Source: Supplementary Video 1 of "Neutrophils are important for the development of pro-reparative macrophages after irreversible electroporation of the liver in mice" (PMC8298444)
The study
The authors apply short, high electric field pulses (IRE, a non-thermal way to ablate tissue) to the liver of living, anaesthetised mice, and use intravital imaging and flow cytometry to study cell death, the neutrophil and monocyte/macrophage responses, and tissue repair.

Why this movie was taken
It is the baseline recording, from liver without IRE, for comparison with movies taken after IRE. The mouse is a LysM-eGFP reporter (BALB/c background); neutrophils are identified as eGFP+ cells (green). Intravenous anti-PECAM-1-PE (red) labels endothelial cells and shows the microvasculature. Single panel, laser scanning confocal microscope with an infrared laser at 920 nm and a 25x objective. Thin lines overlaid on the image appear to be cell tracks, coloured by time (colour bar from blue, early, to red, late). The printed clock runs from 0:00:00 to about 0:14:41 over 48 frames, so about 19 s per frame if evenly spaced. Scale bar 50 µm.

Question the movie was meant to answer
How do neutrophils move in the liver at baseline, by what paths and at what speeds, and where are they relative to the labelled vessels?

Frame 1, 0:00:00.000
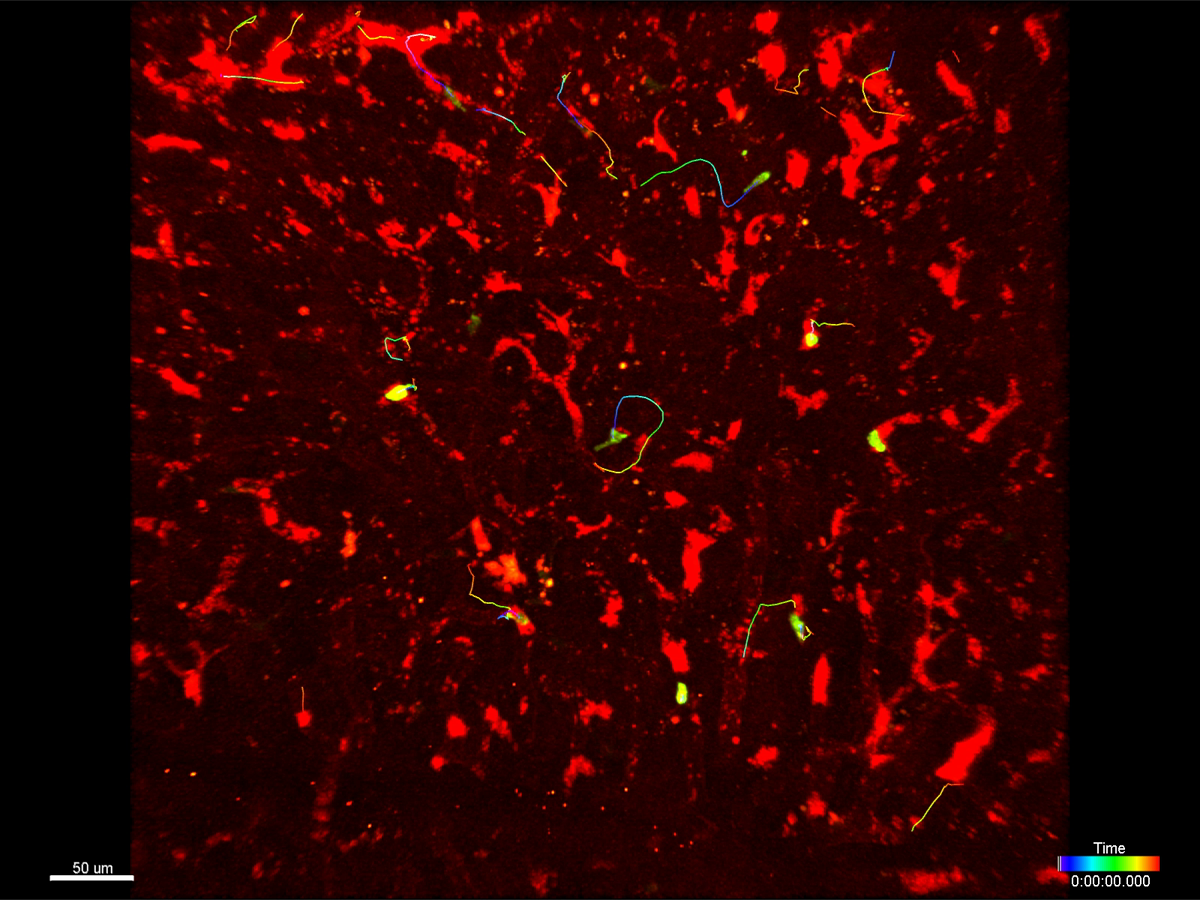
The mouse liver is perfused through sinusoids, narrow capillaries that thread between plates of hepatocytes and carry blood toward the central veins. Neutrophils are small enough to pass through in flow, but in healthy liver some adhere and crawl along the sinusoidal wall, sampling it for signs of damage. This recording asks how they do so without electroporation, so that any later recruitment can be judged against it.

At the start the tissue looks quiet. Only about ten eGFP+ cells are scattered across more than half a millimetre of liver, with no cluster that would suggest a focus of injury. Some are rounded, probably resting or loosely attached; others are elongated, one with a trailing extension, as expected of polarised crawling cells. Several touch PECAM-1-labelled structures, while others lie in unlabelled gaps. Those gaps need not be outside vessels: the hepatocytes are unlabelled, and the anti-PECAM-1 signal is too patchy to outline a continuous sinusoidal network. Some stout, branched patches could even be Kupffer cells that captured antibody.

One frame cannot show movement, but the overlaid tracks preview it: some cells will stay nearly in place, while others will follow curved paths, including a loop, probably imposed by the branching sinusoids.

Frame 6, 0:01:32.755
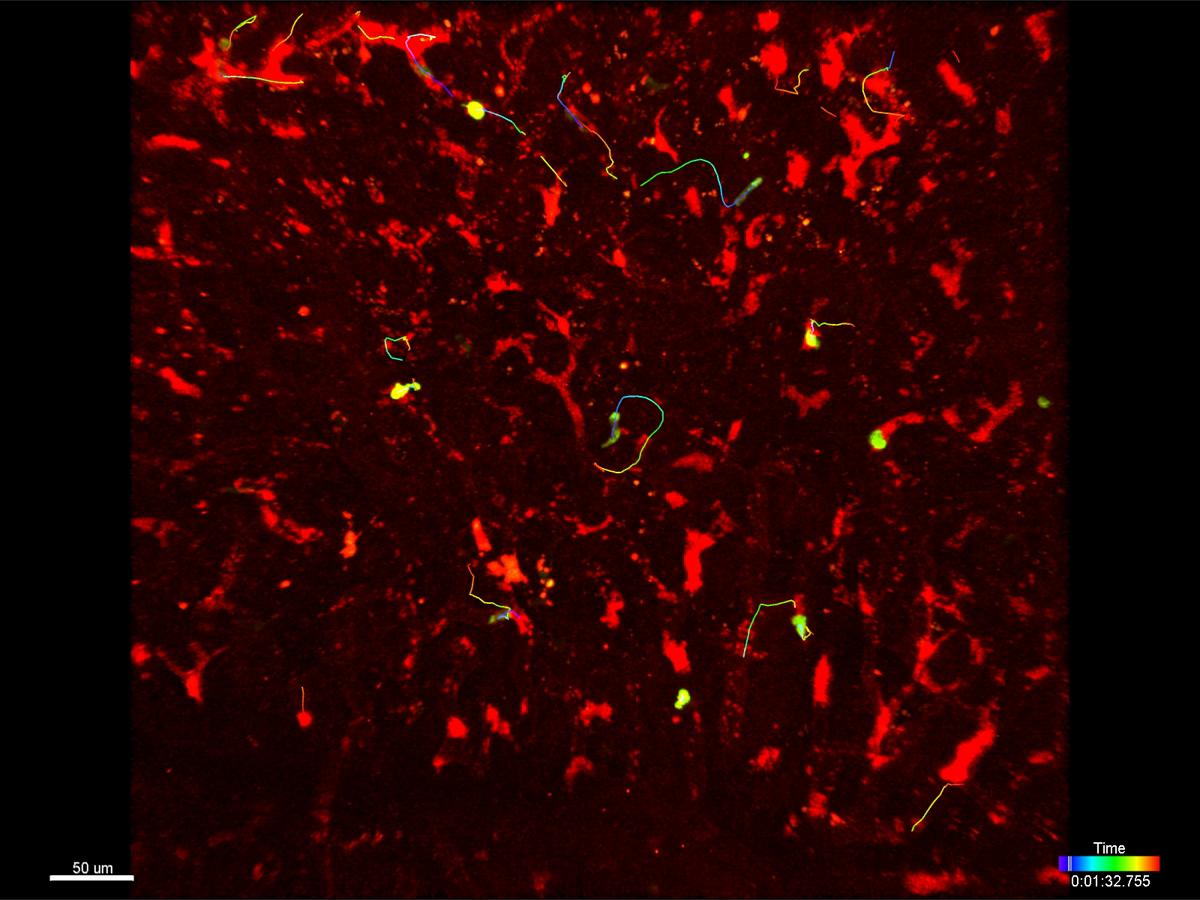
Two ways of travelling now separate: neutrophils that crawl on the vessel wall and cells that probably arrive with the blood. The crawlers polarise and hold on while they advance. At the start of the loop, one pushes its front forward about 10 µm, mostly in the first minute, while its tail lags, so the cell lengthens. A fainter eGFP+ cell moves faster, roughly 25 µm along a PECAM-1-labelled vessel, or about 16 µm/min.

Near the position that cell left, eGFP+ signal appears within one 19 s interval, first as two spots, then as a single bright, rounded cell. That is too abrupt for crawling within the plane, so it was probably carried in by flow and arrested, though entry from another depth is possible. The two spots could be one cell caught while moving, or two cells.

Other neutrophils mainly reshape in place, one extending a protrusion, and none gather into a cluster.

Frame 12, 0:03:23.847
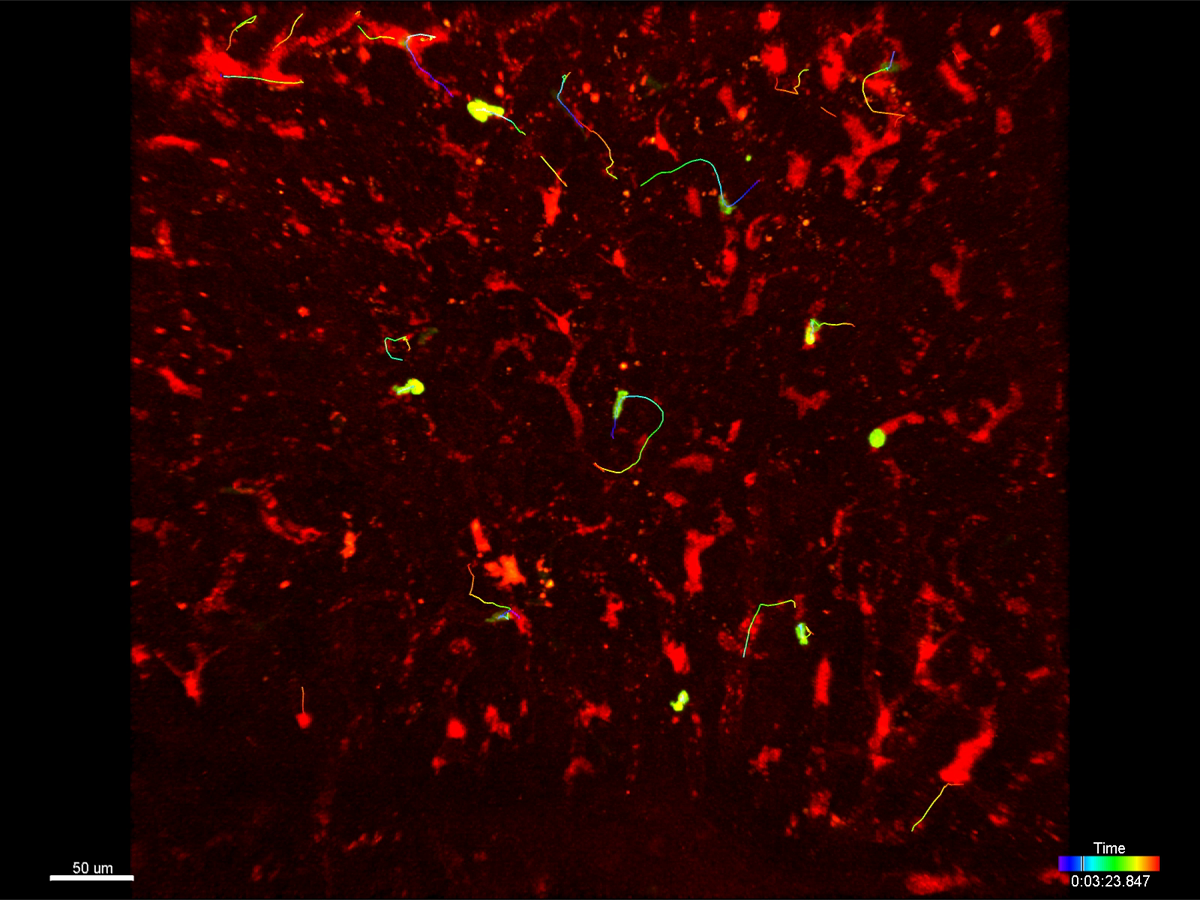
Crawling neutrophils now complete the cycle that moves them: the front extends, then the rear lets go and catches up. In the looping cell the tail retracts further than the front advances, so the cell shortens as its body moves about 15 µm (8 µm/min). Actomyosin contraction at the rear probably drives this, as known from other neutrophils.

A second, stretched cell barely moves at first, then slides to a bend, briefly forks and compacts there. Probably it is testing alternative sinusoidal branches before turning, though the wall between them is poorly labelled. A fainter cell crawls more steadily, about 11 µm/min, through a largely unlabelled gap.

The bright, rounded arrival stays put for about a minute, then pushes out one lobe, which fits adhesion followed by polarisation. At 3:05 a separate bright body appears just behind it within one interval, and by the next frame the two touch, enlarging the eGFP+ footprint from about 160 to 260 µm². A second neutrophil has probably arrived, carried by flow or from another depth, and lodged against the first. Elsewhere, a neutrophil's body shifts into its protrusion, while a faint cell at the tissue edge disappears within one interval, probably carried off by flow or out of the plane.

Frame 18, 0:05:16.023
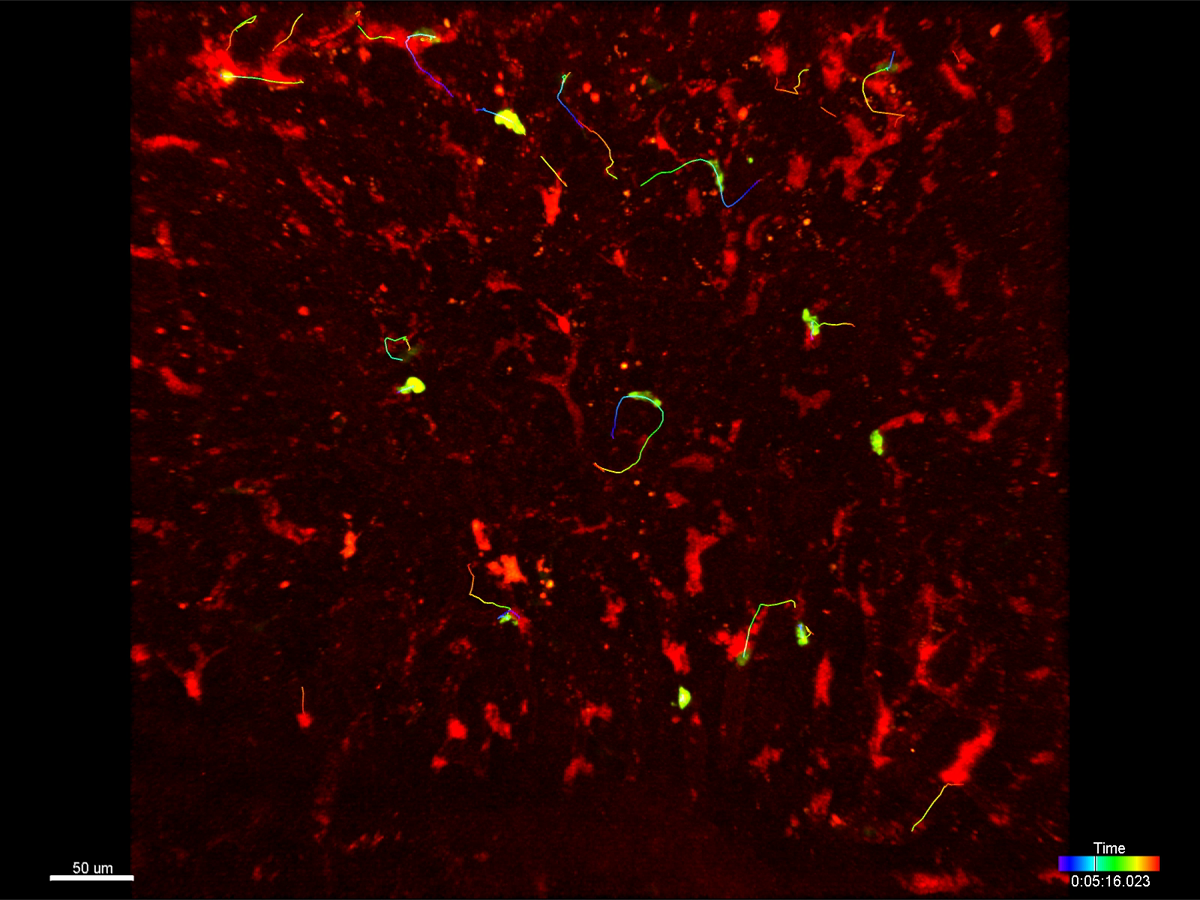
Neutrophils now turn corners without losing polarity, as expected if the front picks a path and the rest of the cell follows. The looping cell first gathers at its bend, extends along the new direction, becomes long and thin, then withdraws its rear, advancing about 16 µm (8–9 µm/min). The cell that had forked commits to one route, doubling back sharply and elongating over about 19 µm (10 µm/min). Sinusoidal walls probably guide both, although PECAM-1 labelling does not trace their paths.

The bright arrival and the body that joined it now shift about 17 µm as a single mass. Their outline looks like one cell, but it keeps most of the enlarged footprint (about 225–265 µm²), so two neutrophils travelling in contact remain the likelier reading. A previously rounded cell touching a labelled vessel becomes irregular and longer, perhaps starting to polarise, while another sends out a new lobe.

Compact eGFP+ signal appears and persists on the large, strongly labelled vessel, fitting arrest from flow; a fainter cell emerges elsewhere. These scattered arrivals have not raised the count, still about ten, and form no cluster.

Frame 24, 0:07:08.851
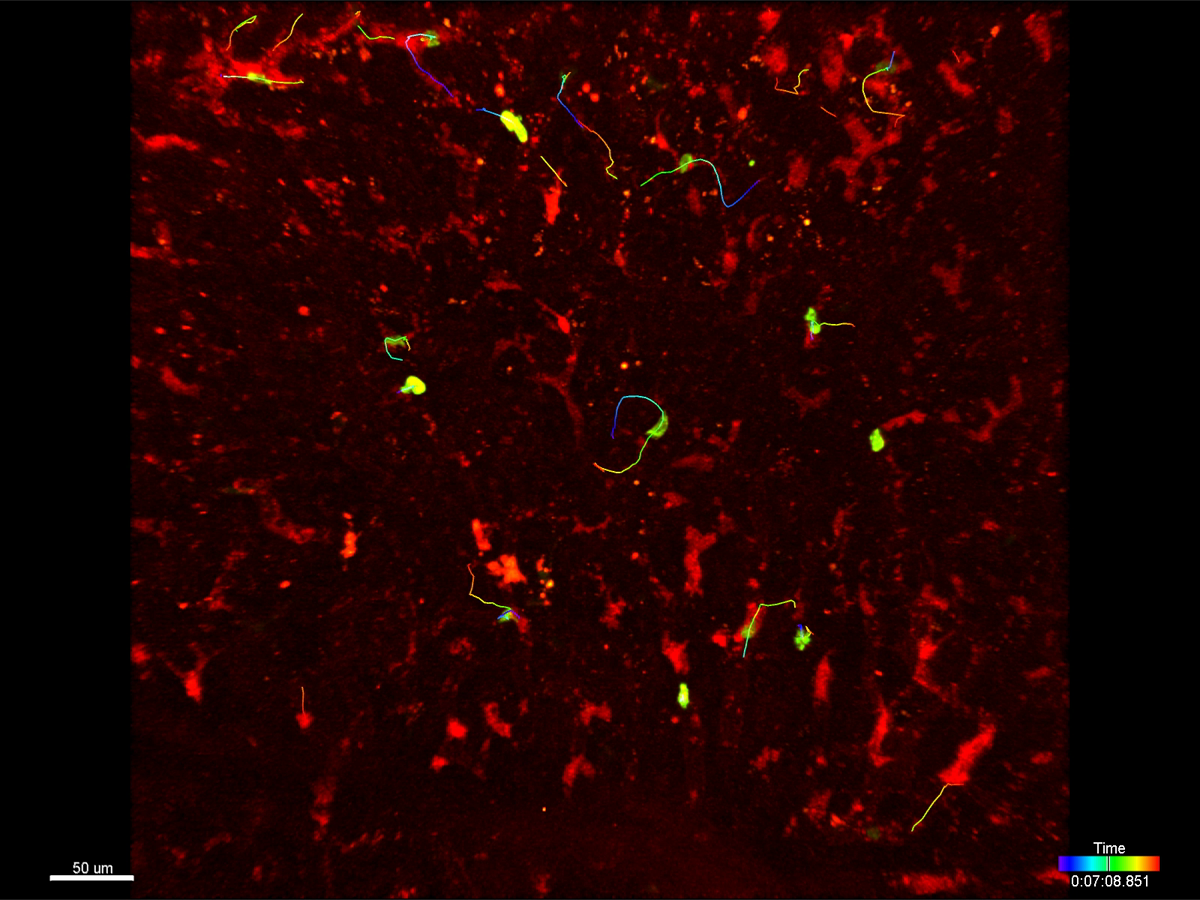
A neutrophil that recently arrived on the large, PECAM-1-labelled vessel now goes from arrest to crawling. It hardly moves for about 40 s, then stretches and travels roughly 17 µm along the vessel. This supports the idea that flow delivers cells that then grip the wall, probably through integrins or through CD44 binding hyaluronan, both known from inflamed liver (PMC4330908). A second, fainter cell follows a labelled segment for about 15 µm, also after a brief pause. On both paths endothelium probably guides the movement.

The looping neutrophil widens at its bend, then pulls its body round, advancing about 18 µm (9–10 µm/min). The cell that had doubled back elongates over the arc and compacts beyond it (about 11–13 µm/min). The faint cell that had crossed the unlabelled gap brightens, probably moving into the plane, and swings through a tight arc of nearly 30 µm at about 14 µm/min, the fastest crawling in this interval.

Meanwhile the joined pair nearly stops, and several compact cells only reshape, one pushing out lobes. Crawling is therefore intermittent. A faint eGFP+ cell visible at the tissue edge for one frame probably passed in flow. Still no cluster forms.

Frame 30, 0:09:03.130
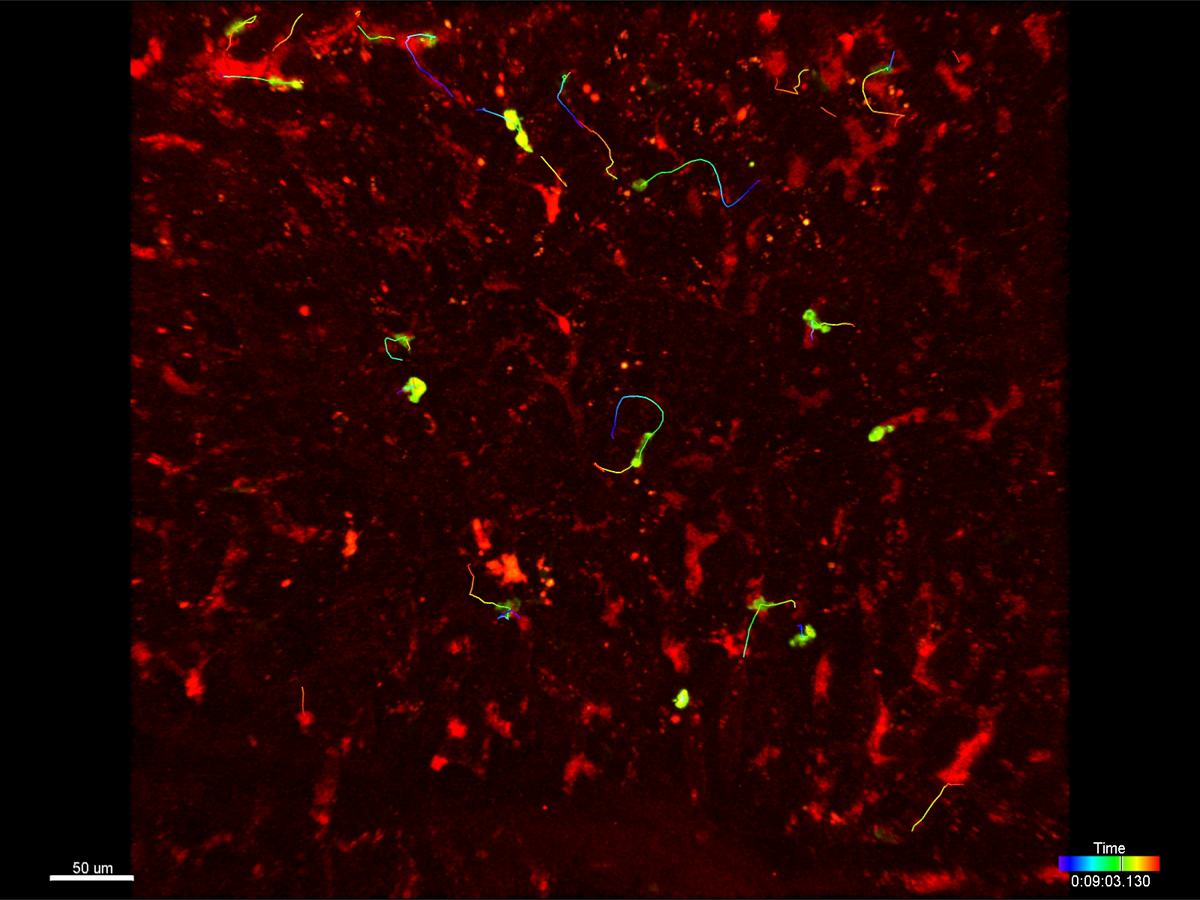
Neutrophils already attached to the vessels now crawl at clearly different speeds under the same baseline conditions. The neutrophil that had doubled back speeds up to about 16 µm/min, covering some 30 µm; it stretches out, then its rear catches up and it compacts. The looping neutrophil keeps to 9–10 µm/min, but leaves its bend as a dumbbell, with a bulky front and rear joined by a thin waist. It may be squeezing through a narrow sinusoid, although an uncontracted rear would look similar.

On the large PECAM-1-labelled vessel, the arrested cell keeps crawling along the wall (about 8 µm/min), and another eGFP+ cell appears beside that vessel partway through, from flow or another depth. The follower of the smaller labelled segment reaches a bend at about 9 µm/min. The tightly turning cell, by contrast, settles at the corner of its arc.

The joined pair stays put but pinches into two lobes, as expected of two touching cells. A compact cell lengthens toward a labelled vessel, and another sends out a side lobe, perhaps preparing to crawl. No cluster forms, and the number of visible cells, about ten, has not risen since the start.

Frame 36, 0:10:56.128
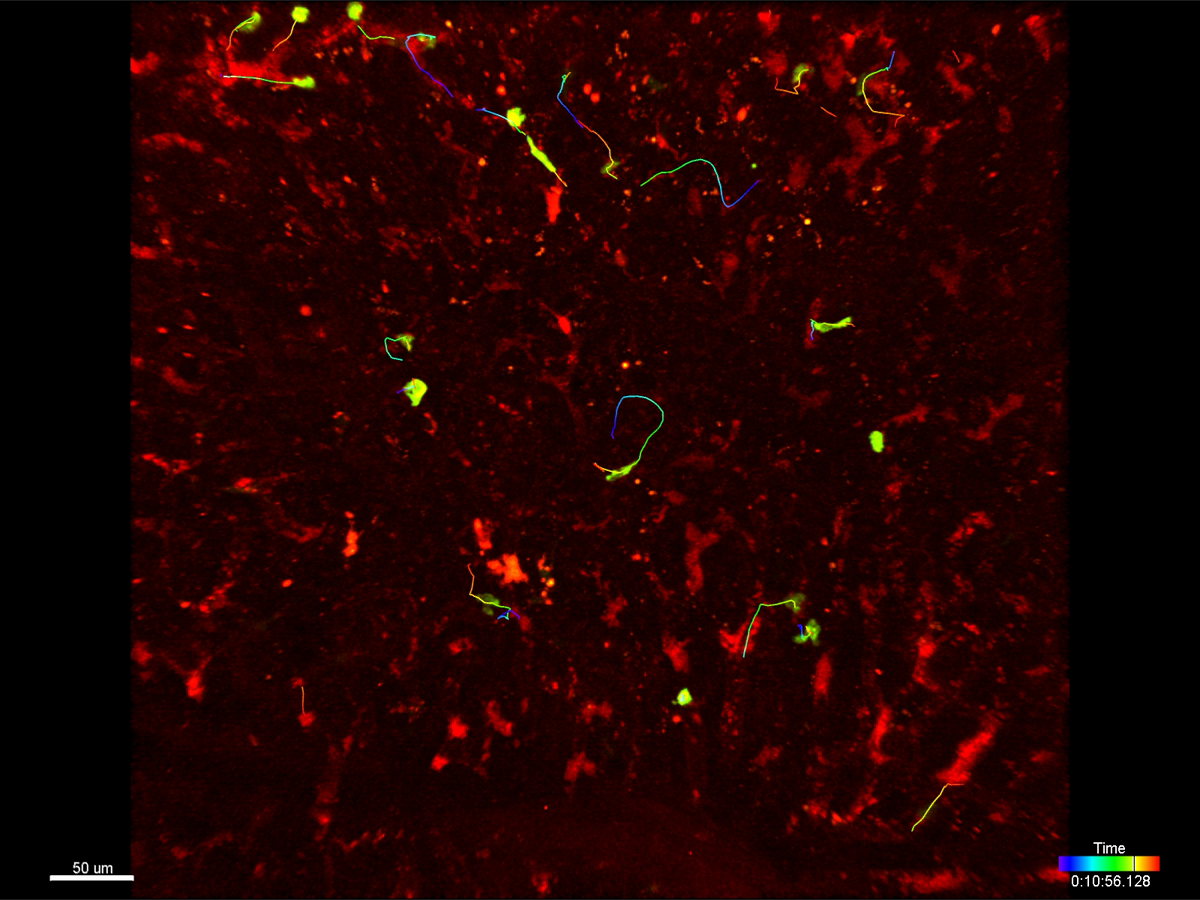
Neutrophils now become more numerous as well as more mobile. Visible eGFP+ cells rise from about ten to 17, mostly along the tissue edge that holds the large vessel, where four form a loose group, probably supplied by flow rather than drawn to injury.

Cells that had only been reshaping begin to crawl, which shows that staying put can be a pause. A lobed cell touching a PECAM-1-labelled patch stretches its side extension to about 24 µm and shifts its body into it, so that lobe became a leading edge. Another leaves its labelled patch by about 12 µm. The joined pair pulls apart: one body stays rounded while the other elongates and crawls away, each the size of a single neutrophil, so they are almost certainly two cells.

The looping neutrophil shortens as its rear catches up at the next bend, then re-extends along the new path (9–10 µm/min), so its waist was transient. The follower of the smaller labelled segment turns its corner and covers about 21 µm toward a compact neutrophil. The fast cell dims but stays traceable through a hooked turn, moving on about 21 µm before slowing. Near it, a faint round cell appears for just over a minute and then vanishes, probably a brief arrest. Elsewhere compact cells stay put, one rounding up beside its vessel.

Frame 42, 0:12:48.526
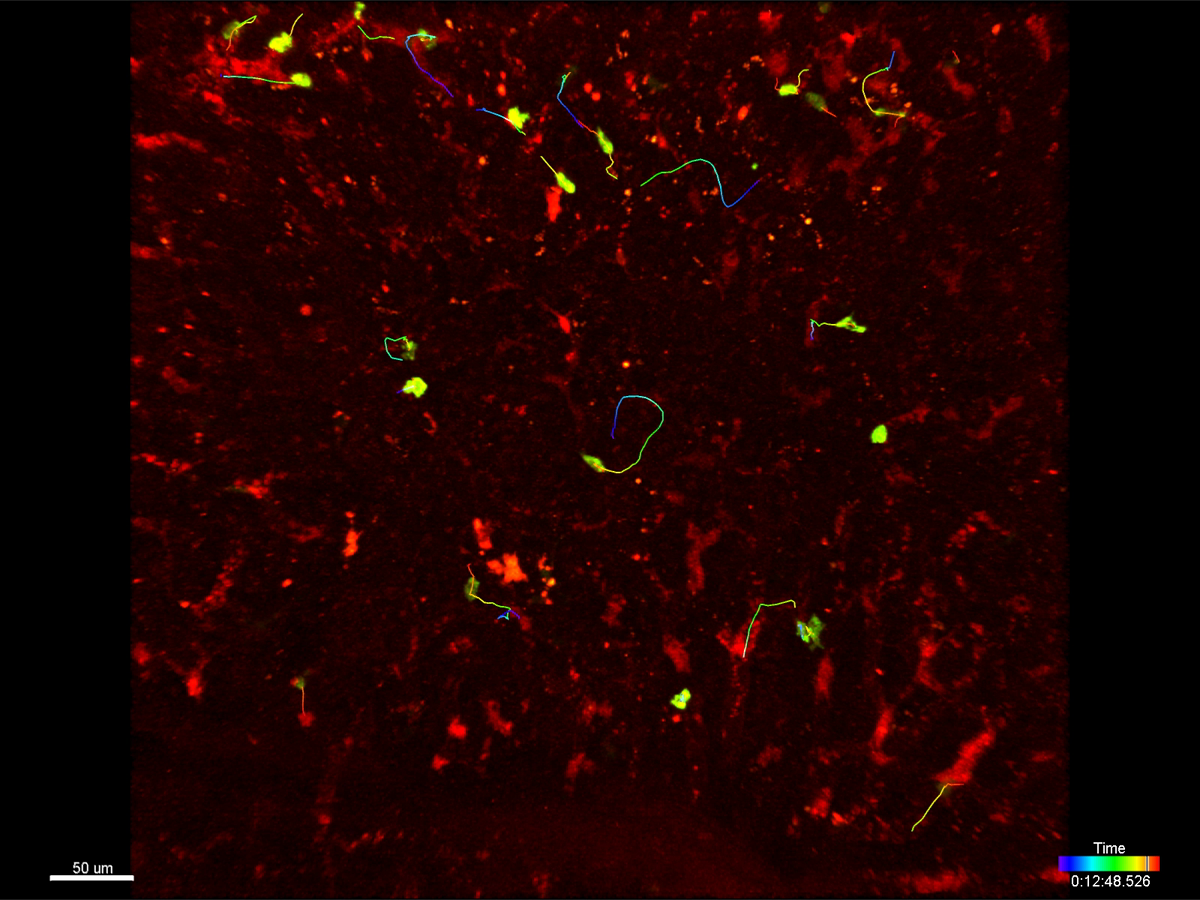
Two neutrophils now meet. The follower of the smaller labelled segment rounds its corner and reaches a compact neutrophil that has only been reshaping; the gap between them closes from about 8 µm to nothing within 40 s, and they stay in contact. Their joined footprint first matches the sum of the two, as expected of touching cells rather than one spreading cell. Whether they signal to each other or simply share a sinusoid is unknown.

Other neutrophils keep alternating between crawling and holding still. The cell that left the bright pair stretches, then draws in its rear beside a PECAM-1-labelled patch after about 23 µm (12 µm/min), while its former partner stays put. The looping neutrophil keeps 9 µm/min and finishes as a compact teardrop, and the lobed cell pulls its tail in, completing its departure.

The fast cell lingers for about a minute, brightens, then turns away and advances about 15 µm toward a stretch another tracked neutrophil used earlier, perhaps a shared sinusoid. Near the large vessel, one neutrophil crawls inward about 20 µm, but the one on its wall almost stops. A faint cell elsewhere crawls up to the end of a stout labelled segment (about 10 µm/min) and slows there. Apart from the one meeting, movement in differing directions gives no sign of a shared attractant.

